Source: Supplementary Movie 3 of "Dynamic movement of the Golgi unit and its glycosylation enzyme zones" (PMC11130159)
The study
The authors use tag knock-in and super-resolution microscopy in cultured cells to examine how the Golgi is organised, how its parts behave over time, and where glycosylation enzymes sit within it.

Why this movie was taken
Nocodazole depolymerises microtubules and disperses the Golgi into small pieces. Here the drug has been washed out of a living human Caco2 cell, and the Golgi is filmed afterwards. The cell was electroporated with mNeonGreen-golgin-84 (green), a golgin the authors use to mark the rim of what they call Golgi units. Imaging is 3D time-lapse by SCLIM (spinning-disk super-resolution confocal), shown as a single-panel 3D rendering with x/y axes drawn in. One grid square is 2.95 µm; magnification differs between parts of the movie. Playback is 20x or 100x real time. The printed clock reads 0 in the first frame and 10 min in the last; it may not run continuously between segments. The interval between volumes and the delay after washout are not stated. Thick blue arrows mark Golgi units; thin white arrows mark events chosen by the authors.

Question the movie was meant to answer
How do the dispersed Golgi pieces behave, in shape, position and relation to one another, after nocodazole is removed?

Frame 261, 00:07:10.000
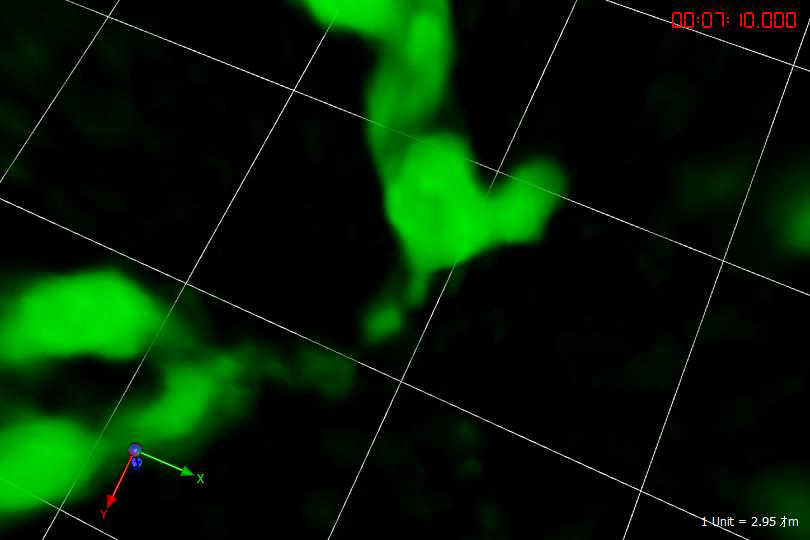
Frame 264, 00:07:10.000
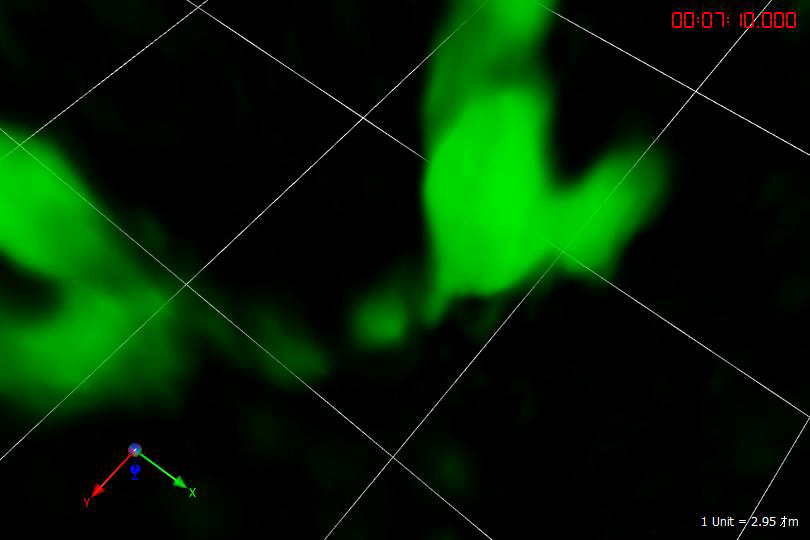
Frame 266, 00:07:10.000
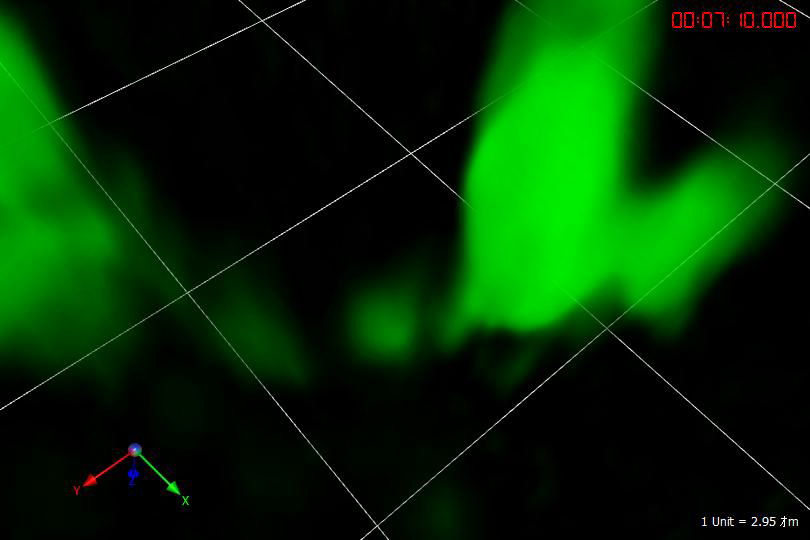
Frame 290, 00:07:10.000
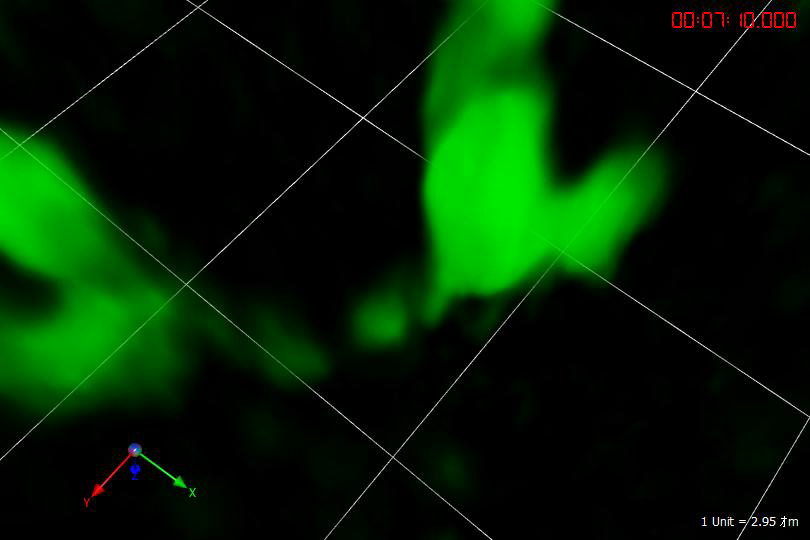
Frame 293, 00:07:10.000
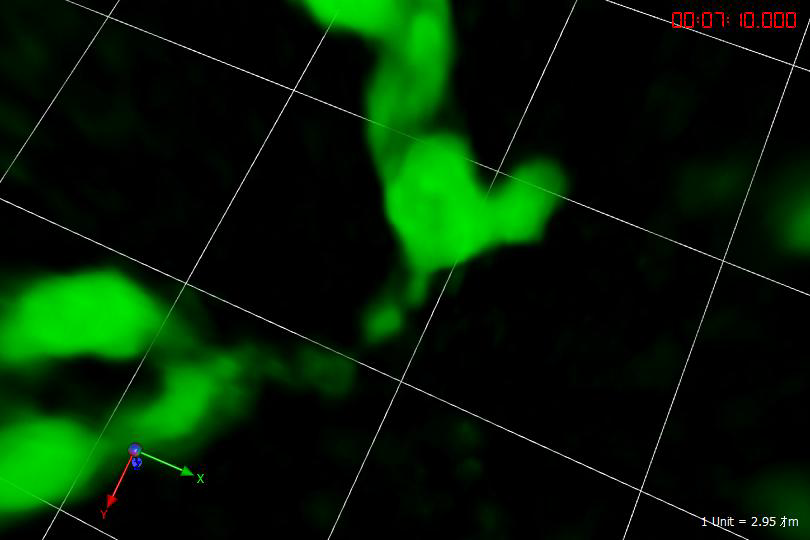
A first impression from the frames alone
The link forms from aligned pieces, and the gap changes sides before closing. Seen: at 7:10 a stub, a bead and the ring's process lie along one curve with a gap on the ring's side. At 7:20 a strand rises from the ring and stops short of the unit. At 7:30 the gap is back on the ring's side (notes), and by 7:40 a continuous strand exists. Simple outgrowth from one unit does not predict this. Inference: either pieces pass back and forth along one track, or a thin golgin-84-poor tubule already spans the gap and golgin-84 patches slide along it. The second would mean the membrane connection precedes the visible 'fusion'.

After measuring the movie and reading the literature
Golgi link's gap changes ends before it joins
In one pair of Golgi pieces reconnecting after a drug is removed, a thin thread is first seen standing on one piece and, half a minute later, hanging from the other with the gap at the opposite end, before a continuous, brightening link appears.

The tests that would decide the mechanism cannot be run on this file: it has one golgin marker, no microtubules and one volume every 10 s. What follows concerns one link in one cell.

When microtubules return after nocodazole, scattered Golgi units reconnect by thin tubules. The first reader noticed that one link did not simply lengthen until it touched: its gap seemed to change ends. That is partly right. I traced the brightest path between cup and ring in each volume, hiding the drawn grid, and compared it with paths through empty background. The link is real from 7:00. At 7:00 a strand stands on the ring with a dark gap of 0.48 um below the cup. At 7:30 a strand hangs from the cup with a dark gap of 0.43 um toward the ring. From 7:40 no stretch is dark and the link brightens to 8:00.

The steps between are weak. At 7:10 stub, bead and ring process line up, also in oblique view, but the break is near mid-path and only as wide as the resolution; the two renderings disagree on its half. At 7:20 the supposed shortfall adjoins a grid crossing and holds faint signal. The dimmest point also wanders after the link is continuous, so only the resolved gaps at 7:00 and 7:30 count. Even the 7:30 gap lies slightly above the background minimum, and the images were filtered, deconvolved and shown in opacity mode, so a faint bridge is not excluded.

The simplest account is that the ring sends out a tubule, visible from 6:50; it touches the cup; it parts near the ring; and it is rejoined by 7:40. Identity of the strand, contact, break and fusion are inferred. Growth from both sides is the main rival. A hidden golgin-84-poor tubule is untested; shuttling on a track rests on one bead. One uninterrupted outgrowth does not fit well, but breakage and rejoining are ordinary candidates: one other strand in this cell looks broken then rejoined, and Movie 5 shows extension then scission. None of the three other movies opened shows the switch.

The authors label this site 'Fusion', say units reconnect through tubules, and describe a partition that comes and goes before fusion. The nearest outside paper, a review, describes tubules from donor stacks docking and fusing with acceptors, balanced by cleavage. Only the order of gap positions is left as new, and Supplementary Fig. 5c, which shows this experiment, could not be opened. I score it low: a single-event detail of a known process.

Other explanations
1. Two-sided growth: the ring's process retracts and the cup sends its own tubule (about 0.2). For: at 7:30 a cup strand and a short ring process coexist. Against: the cup strand would appear almost whole between volumes, along a line already occupied at 7:10-7:20.

2. Pre-existing golgin-84-poor tubule with sliding patches (about 0.1). For: faint signal persists at 7:10-7:20, and the 7:30 dip is slightly above the background minimum. Against: the 7:00 gap is at background over about 0.5 um; the strand changes course between volumes; no link is visible at 6:40. One marker cannot show an unmarked tubule, so this is untested rather than refuted.

3. Fragments shuttling along one microtubule (about 0.1). For: a compact bead at 7:10 in line with stub and process. Against: one bead in one volume, not followed; microtubules unlabelled.

4. Display and processing alone: median filter, inverse deconvolution, opacity display, drawn grid, motion during the z-stack (about 0.1 for the 7:00/7:30 switch; likely for much of the 7:10 and 7:20 gap detail). For: stated processing and 180 nm resolution, grid crossing at 7:20, disagreement between renderings at 7:10 and 7:50. Against: both renderings place the 7:30 gap on the ring side in 100% of runs.

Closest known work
Nearest opened: PMC9263219 (review; passages): live imaging showed tubules elongating from 'donor' stacks, driven by dynein and microtubules, which dock and fuse with 'acceptor' stacks (citing Feinstein and Linstedt 2008; Cervigni et al. 2015); the ribbon balances formation and cleavage of connections. Same: outgrowth, docking, fusion, cleavage. Left as new: the order of gap positions in this one link.

PMC11130159 (source; opened): same event labelled as tubule-mediated fusion; a partition comes and goes before unit fusion. Differs: no account of gap side or of which unit supplies the tubule.

PMC6713163 (review; passages): tubule extension, tethering and fusion is the prevailing view; argues for pleiomorphic linker compartments between stacks. Differs: no such time course in the passages read.

PMC2441696, tried as a guess for Feinstein and Linstedt, was not in the open collection and not read.

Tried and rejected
Rejected: dynamics within 7:10, since those frames are held copies; the 7:20 dip as a clean gap; the x100 segment as a second dataset, since it shows the same volumes. The automatic path fails at 8:20, where the cup endpoint missed the link, and takes an odd route in the single x100 7:00 path. Ten searches found no paper reporting this sequence; older live-imaging papers are not in the open collection. Not measured: unit tracks (the cup merges with the upper unit) and how often other links switch gap side.

